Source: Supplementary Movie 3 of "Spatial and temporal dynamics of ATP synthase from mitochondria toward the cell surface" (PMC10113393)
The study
The authors examine where ATP synthase, an enzyme classically placed in the mitochondrial inner membrane, is found in cultured human cancer cells and how its location changes over time, using proteomics, gene expression analysis and live imaging.

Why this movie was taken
It is one of several fields used to follow ATP synthase in untreated living A549 lung cancer cells. Green is ATP5B-paGFP, the ATP synthase beta subunit fused to a photoactivatable GFP; it becomes visible only after a 405 nm pulse, so the same activated protein is followed rather than newly made protein. Red is CellMask, a plasma membrane stain. Single merged confocal view. The methods give one image every 0.4 s for 15 min for this type of recording; no clock or scale bar is seen in the supplied frames, and the playback speed and time span of this file are not stated. The white arrowhead was added by the authors; the movie description does not say what it marks.

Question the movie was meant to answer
How do the green ATP5B-paGFP signals behave over time, and how does their position relate to the red-labelled plasma membrane?

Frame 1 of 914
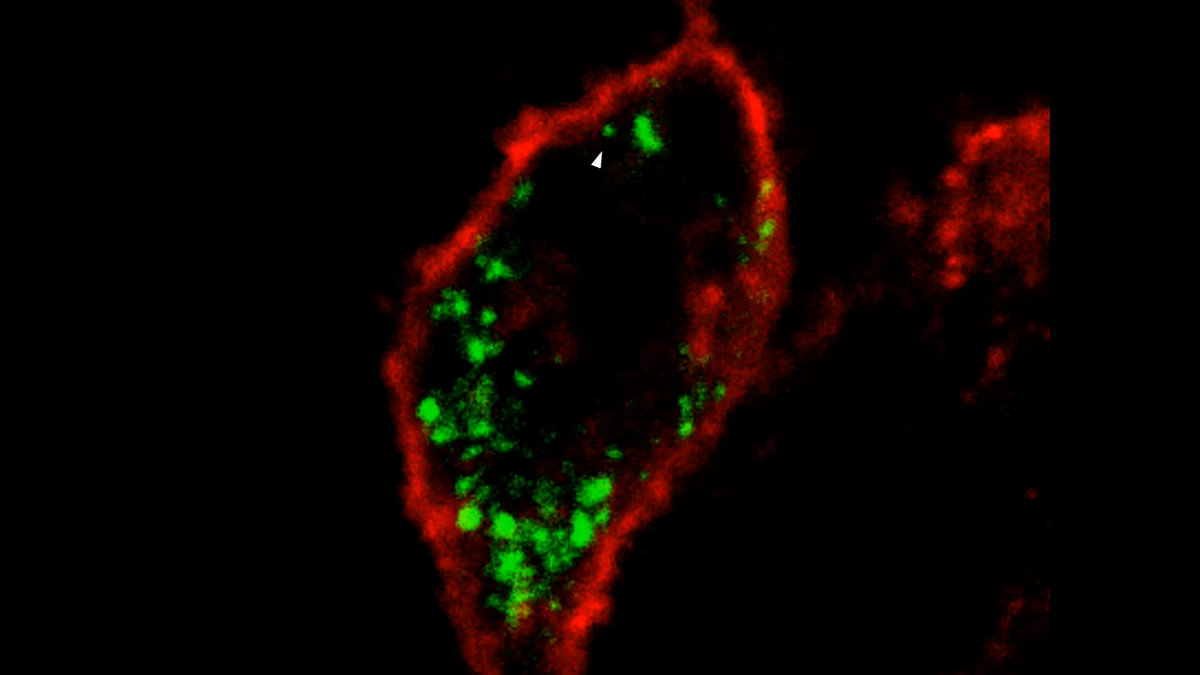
This living A549 lung cancer cell normally makes ATP synthase beta subunits from a nuclear gene, imports them into mitochondria and assembles them into the F1 head of the enzyme, which uses the proton gradient across the inner membrane to make ATP. Other studies have found ATP synthase on the surface of some cells, and work in other systems suggests that mitochondria could carry it outward along the cytoskeleton. Because ATP5B-paGFP is visible only after photoactivation, a later signal at the CellMask-stained plasma membrane would point to movement of existing protein rather than new synthesis.

For now, most activated ATP5B sits inside the cell in discrete rounded or irregular bodies, probably mitochondria or optical slices through their network, though no mitochondrial marker confirms this. They crowd the tapering end and one flank, around a dark central region that is probably the nucleus. Near the opposite end, a small punctum by the arrowhead lies just beneath the membrane, beside a larger body, with a narrow gap still separating it from the CellMask. A few puncta on the other flank already overlap the stain, but confocal resolution cannot tell insertion in the membrane from close apposition. Fainter internal CellMask probably reflects endocytosed membrane.

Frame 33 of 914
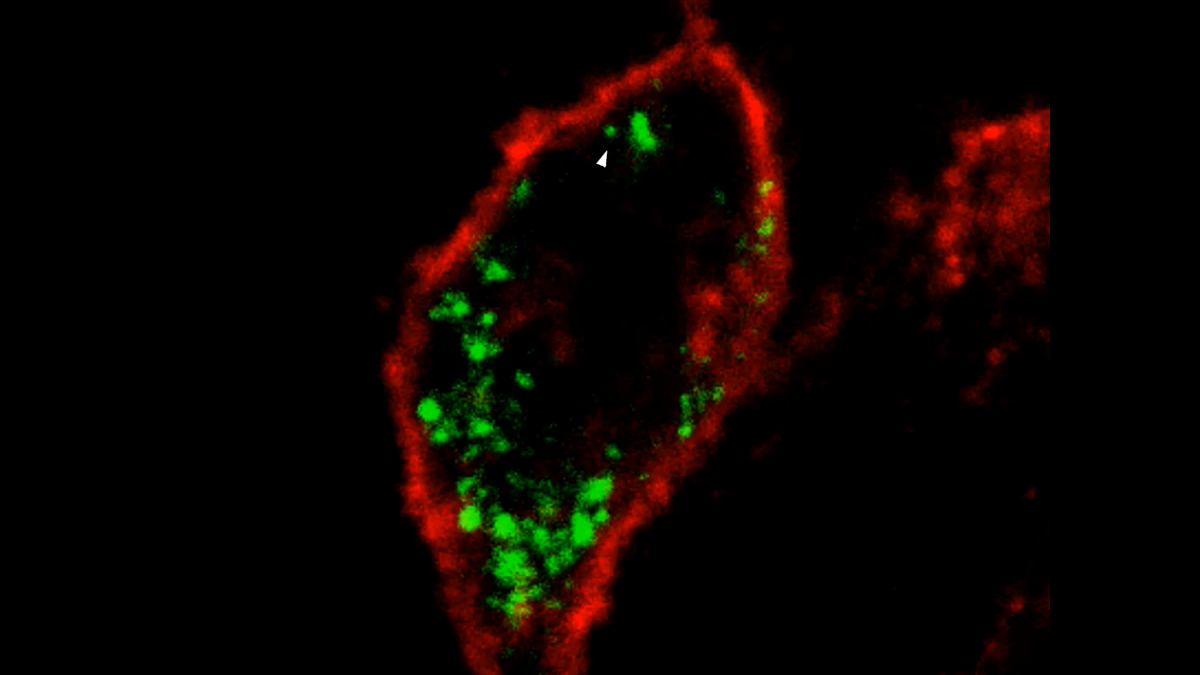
The ATP5B-carrying bodies are essentially holding their places, so no transfer of ATP5B to the plasma membrane is visible yet. The small punctum by the arrowhead stays just beneath the CellMask-stained edge with its narrow gap still open, and its tiny shift is no more than local jitter. The larger body beside it changes outline slightly, which could be a small reshaping, a tilt or a change of focus, but it does not travel.

This stillness fits what is known of mitochondria in other cells, which often pause, held by the cytoskeleton or by contacts with the ER, between bouts of motor-driven transport. Free diffusion of single proteins would spread the signal, so the activated ATP5B is probably retained within organelles. On the opposite flank, the puncta overlapping CellMask also persist, suggesting stable positions at or against the membrane rather than a brief passing contact, although insertion remains unproven.

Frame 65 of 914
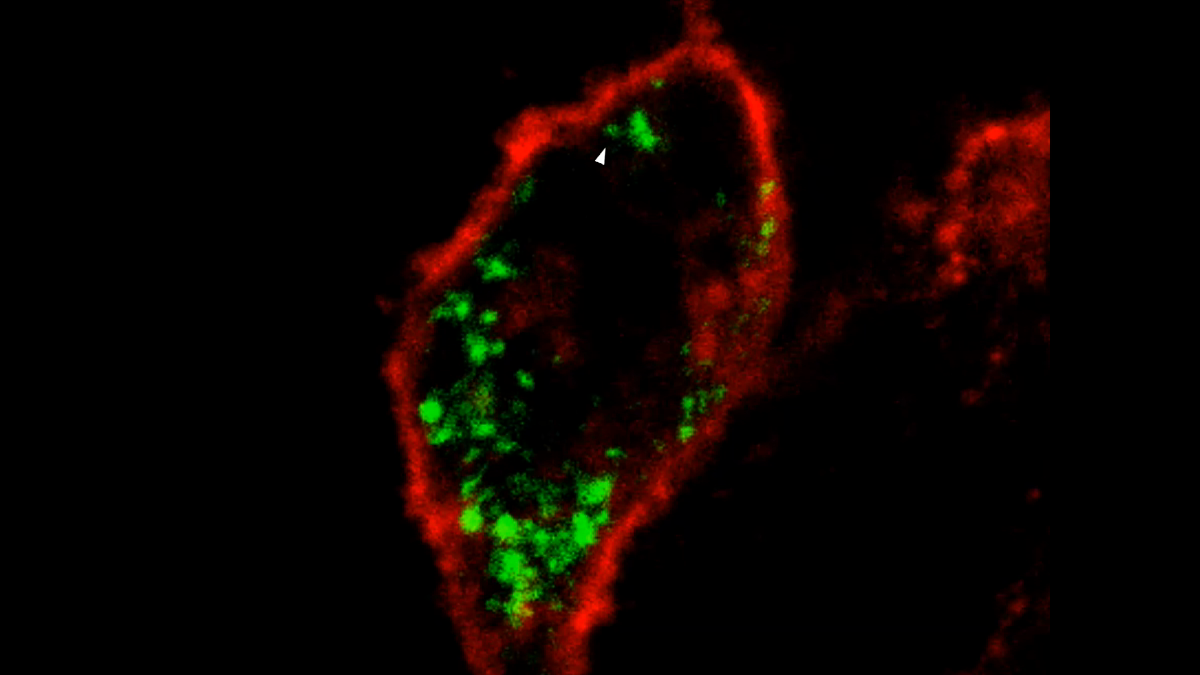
The cell still keeps most of its activated ATP5B in nearly stationary bodies, with only small changes near the membrane. The punctum by the arrowhead holds its position and becomes less round, while the gap to the CellMask narrows until the two almost touch. Because the punctum barely travels, the gap seems to narrow mainly where the stained edge reaches inward, perhaps through slight cortical movement or a change in focus. This is closer apposition, not evidence that ATP5B has entered the membrane.

Nearer the pole, a faint punctum against the inner face of the membrane becomes brighter and more compact in the later part of the interval. Without further photoactivation, new synthesis could not explain this, so an ATP5B-carrying body has probably drifted into the optical plane or condensed there; no path from the interior is visible. On the opposite flank, the membrane-overlapping puncta persist, again favouring retention at or near the cortex over free diffusion.

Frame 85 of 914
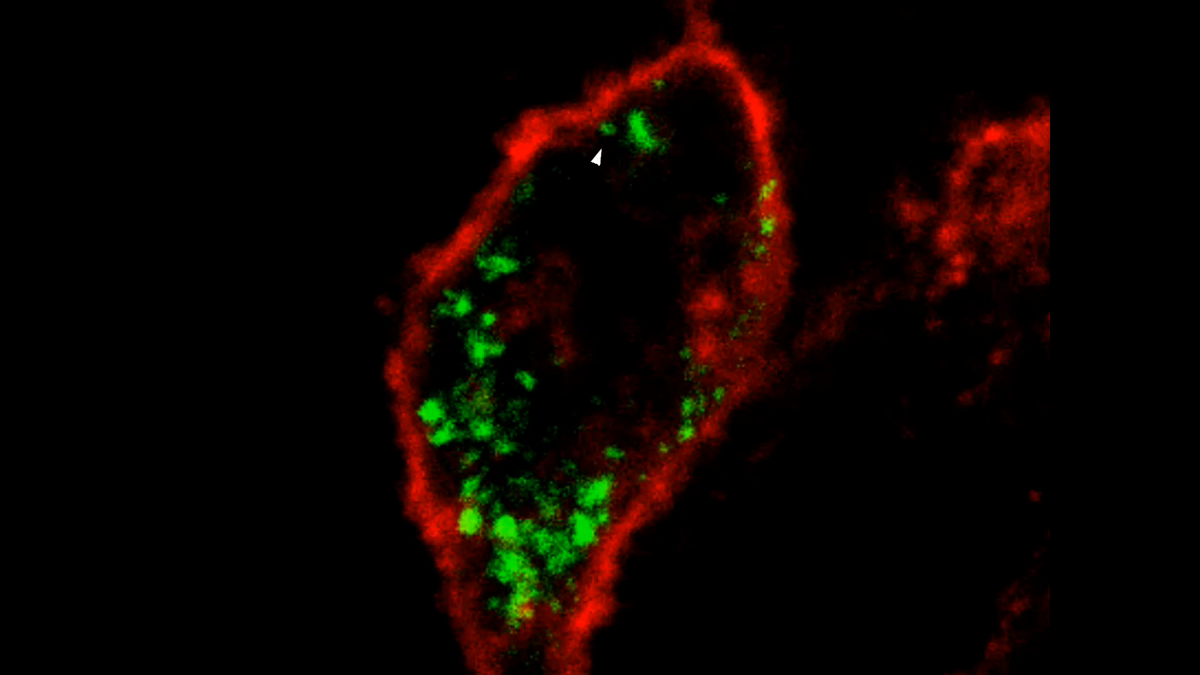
The cell still holds most of its activated ATP5B in nearly stationary bodies, but the punctum by the arrowhead takes a small step outward late in the interval. It becomes compact again, shifts by about a third of its own width away from the larger body, and now lies closer to the inner edge of the CellMask-stained membrane. Unlike the earlier narrowing, this involves movement of the punctum itself. Short motor-driven transport or a tug from the cortical cytoskeleton could cause it, but one step this small could also be confined jitter or a tilt through the optical plane. The ATP5B is closer to the membrane, not demonstrably in it.

The larger body keeps its size and place. Near the pole, the punctum gives back only part of its recent brightening and stays against the inner face of the membrane, so it is better read as a lasting ATP5B-carrying body passing slightly through focus than as a new arrival. The puncta overlapping CellMask on the opposite flank persist, consistent with continued retention near the cortex.

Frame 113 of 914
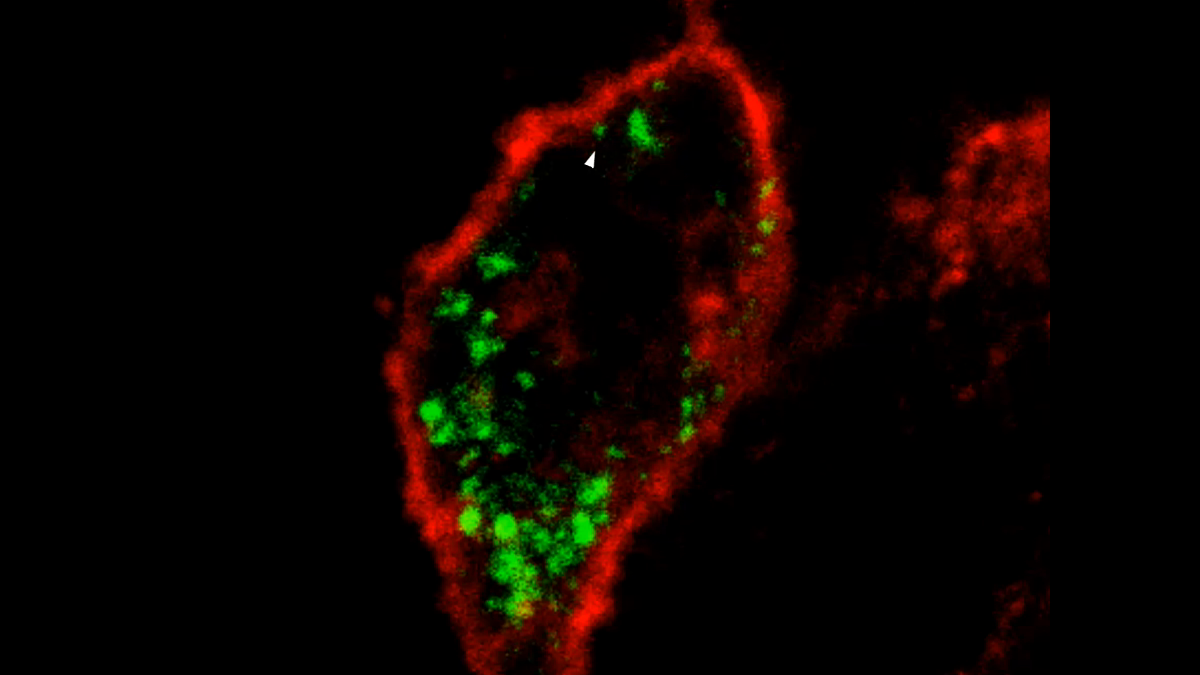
The punctum by the arrowhead makes a second small move away from the larger body, while the rest of the activated ATP5B stays in place. It shifts by about half its own width, mostly along the inner edge of the CellMask-stained membrane, and ends pressed closer against it. Because the larger body does not shift, drift of the whole cell is unlikely.

Two shifts in a similar direction weaken the earlier suggestion of confined jitter. The file repeats each image for 16 to 18 frames, so only one new image falls here, and an abrupt motor step cannot be told from steady creeping. A small mitochondrion or fragment pulled by a motor would fit, as would a slow tug from the cortex. The punctum also looks slightly smaller, probably from tilt or focus; ATP5B release cannot be inferred. It now borders the membrane stain, without showing insertion. The puncta on the opposite flank still overlap CellMask, again without travelling.

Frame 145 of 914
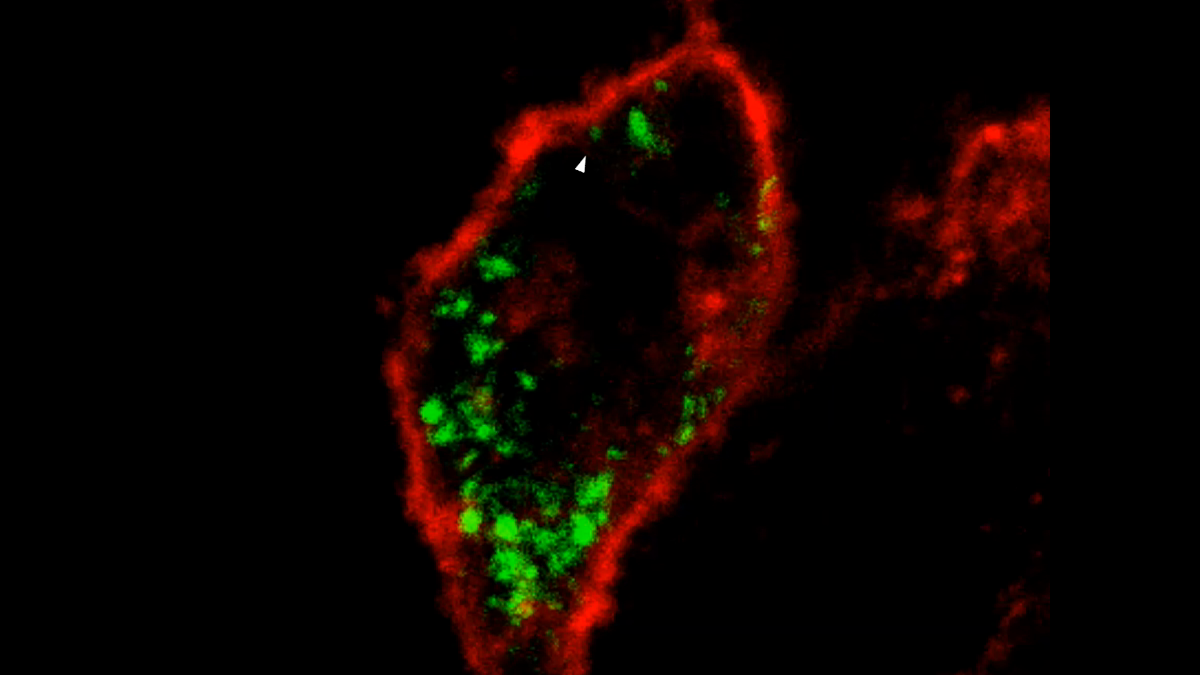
The punctum by the arrowhead continues to creep along the inner edge of the CellMask-stained membrane, away from the larger body, which stays put. This shift is less than its own width and builds gradually, so short steps by a weakly engaged motor, slow cortical drag or a loosely tethered mitochondrial fragment all remain possible. The consistent direction still argues against random jitter. The punctum is now faint, but its signal stays mostly distinct from the membrane stain, so the cell appears to be moving this ATP5B along the cortex rather than into the membrane.

On the opposite flank, the upper of the two ATP5B puncta overlapping CellMask becomes longer and thinner along the membrane, nearly bridging the gap to its neighbour late in the interval. An organelle flattening or tilting against the cortex is a likely explanation. ATP5B spreading within the membrane could look similar, but would be expected to keep extending. Most ATP5B deeper in the cell remains retained in stationary bodies.

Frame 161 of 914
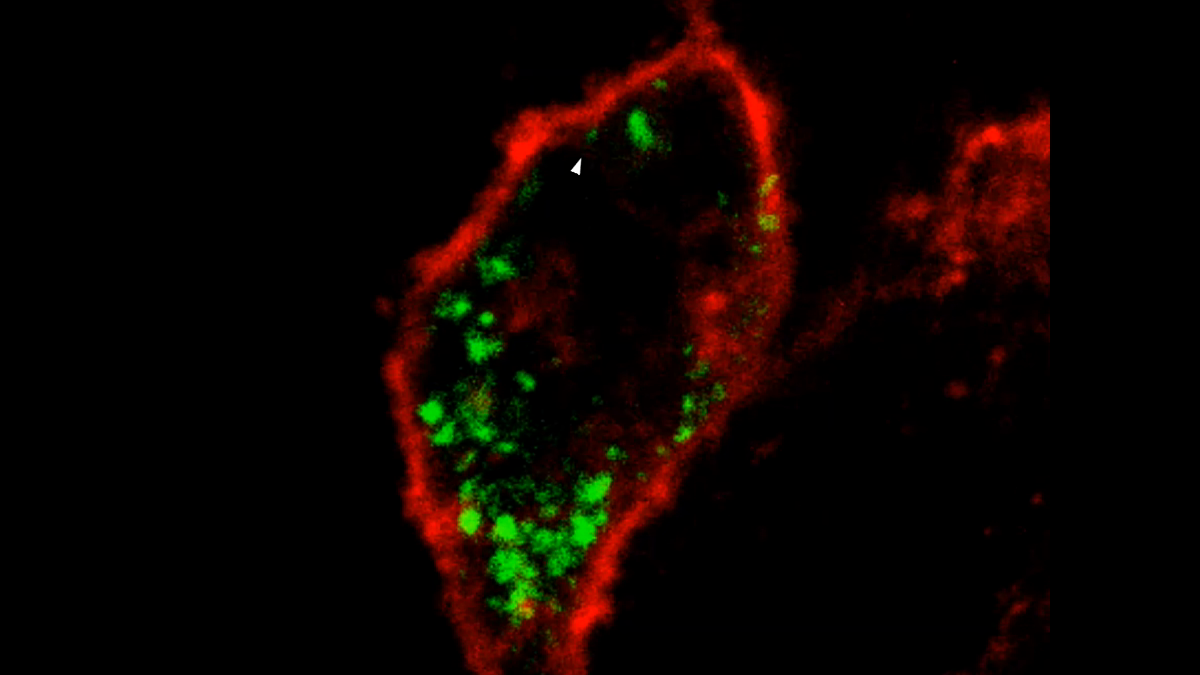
The two ATP5B puncta overlapping CellMask on the opposite flank become separate again. The thin extension of the upper one retracts, and the lower one becomes broader and rounder within the membrane stain without brightening. Because the stretch did not keep extending, it argues against ATP5B spreading freely in the membrane and favours small organelles tilting or reshaping against the cortex. The lower punctum's overlap means close apposition at most, since an organelle pressed beneath the membrane could look the same as inserted protein.

The punctum by the arrowhead keeps creeping along the membrane, away from the larger body, by about a quarter of its own width. That is at least as much as in either of the two previous images, so the movement has not stalled. It stays faint and thin at the inner edge, which suits a loosely held mitochondrial fragment, though the dimness makes its position uncertain. Deeper ATP5B bodies remain in place, so any movement is still local.

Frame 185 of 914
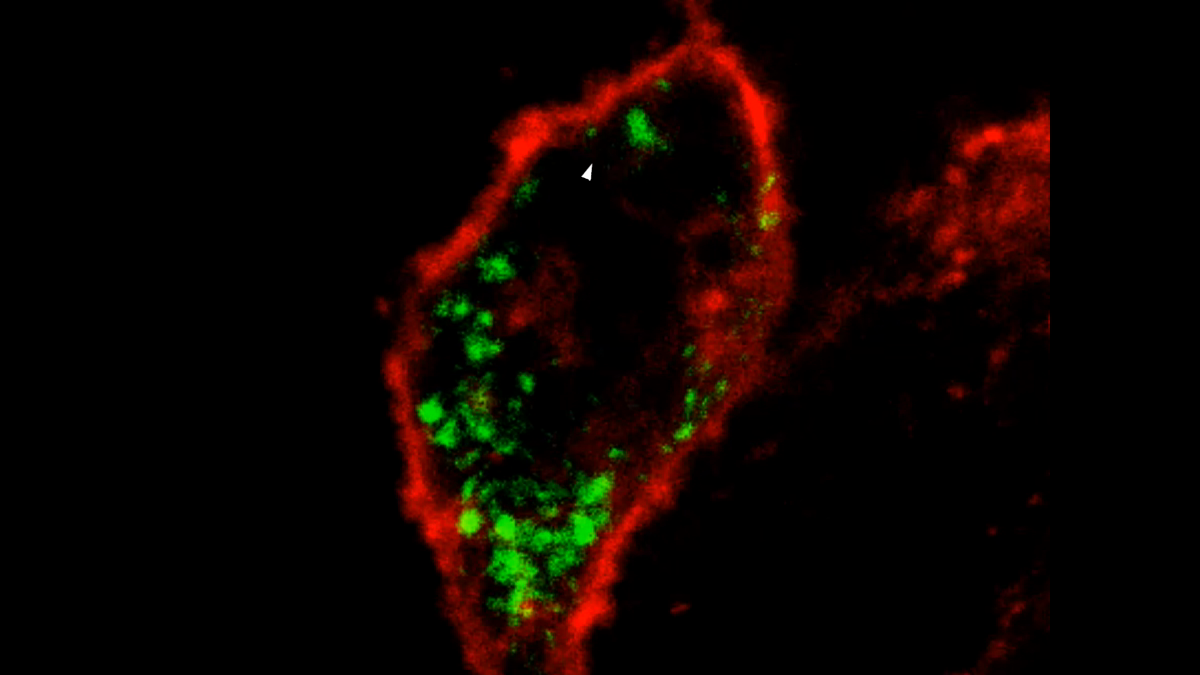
The cell pauses its cortical movement of ATP5B. The punctum by the arrowhead shifts a little farther from the larger body, then returns by nearly as much, so it makes almost no net progress along the inner edge of the CellMask-stained membrane. This small back-and-forth means the earlier run of movements has not continued for now. The punctum looks rounder but recovers only a little brightness and stays much dimmer than at the start, so tilt or focus remains likely but partial loss of ATP5B cannot be ruled out. A small mitochondrial fragment on a slack cortical tether would behave this way, still without evidence of insertion.

Elsewhere, a dark space within the internal CellMask becomes clearer, ATP5B bodies along the lower opposite flank look more elongated, and the upper membrane-overlapping punctum thins. The dark space could be a vacuole, and a small shift in the optical plane could contribute. Both overlapping puncta persist, so ATP5B remains retained near the cortex.

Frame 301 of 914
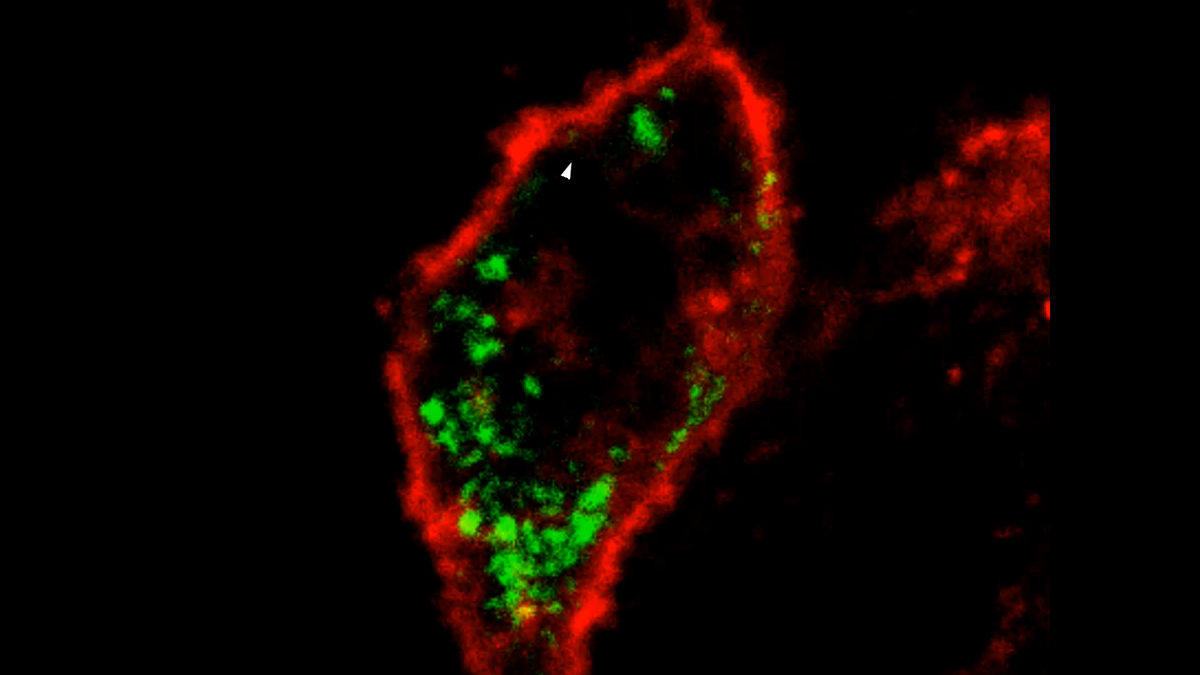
The cell resumes its slow transport of ATP5B along the cortex, so the earlier stall was a pause. The arrowhead's punctum creeps farther from the larger body, by about twice its own width, and its faint remnant now overlaps the inner fringe of the CellMask stain. The larger body shifts far less, so drift of the whole cell cannot explain this. A small mitochondrial fragment pulled by a motor or by cortical flow remains plausible. The signal is so weak by the end that its identity rests on continuity of position, and the dimming does not show that ATP5B has dispersed into the membrane.

Near the pole, the other small punctum does the opposite. It stays against the inner face of the membrane for most of the interval, then begins to move inward late, opening a clear gap from the CellMask. Contact with the membrane can therefore end as well as form.

On the lower opposite flank, separate ATP5B bodies rearrange into a slender, partly looped chain parallel to the membrane. Mitochondria bending or aligning along the cytoskeleton could produce this; fusion cannot be established. Higher up, the lower overlapping punctum dims while the upper becomes rounder. Most deeper ATP5B stays in place.

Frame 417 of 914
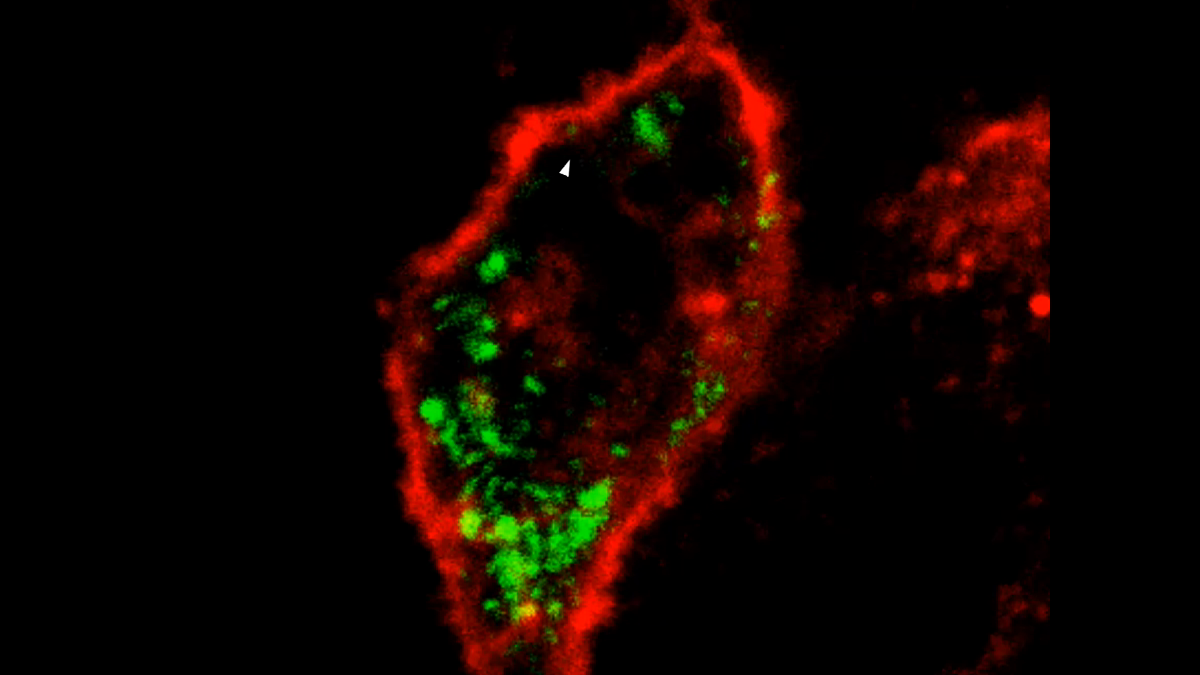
The cell now carries one ATP5B punctum inward while holding another at the cortex. The small punctum near the pole continues to leave the membrane, travelling inward by about its own width until it sits near the larger body, well clear of the CellMask. It can be followed from image to image and the membrane does not retreat with it, so this is movement of an ATP5B-carrying body. A motor pulling a small mitochondrion inward is plausible, though no motor is reported here.

The arrowhead's punctum stops moving away from the larger body, shifts outward by less than its own width, and is clearer by the end, sitting in the inner fringe of the CellMask stain. Its recovery means bleaching alone did not cause the earlier dimming. A fragment docked on cortical cytoskeleton remains plausible, and insertion is still unproven.

On the opposite flank, the two overlapping puncta keep their places while their brightness fluctuates. Below them, the looped chain loosens late into separate clumps, which favours temporary alignment over lasting fusion. The neighbouring cell's thin process toward this cell breaks early into beads, leaving an isolated dot, probably as a protrusion retracts or leaves focus.

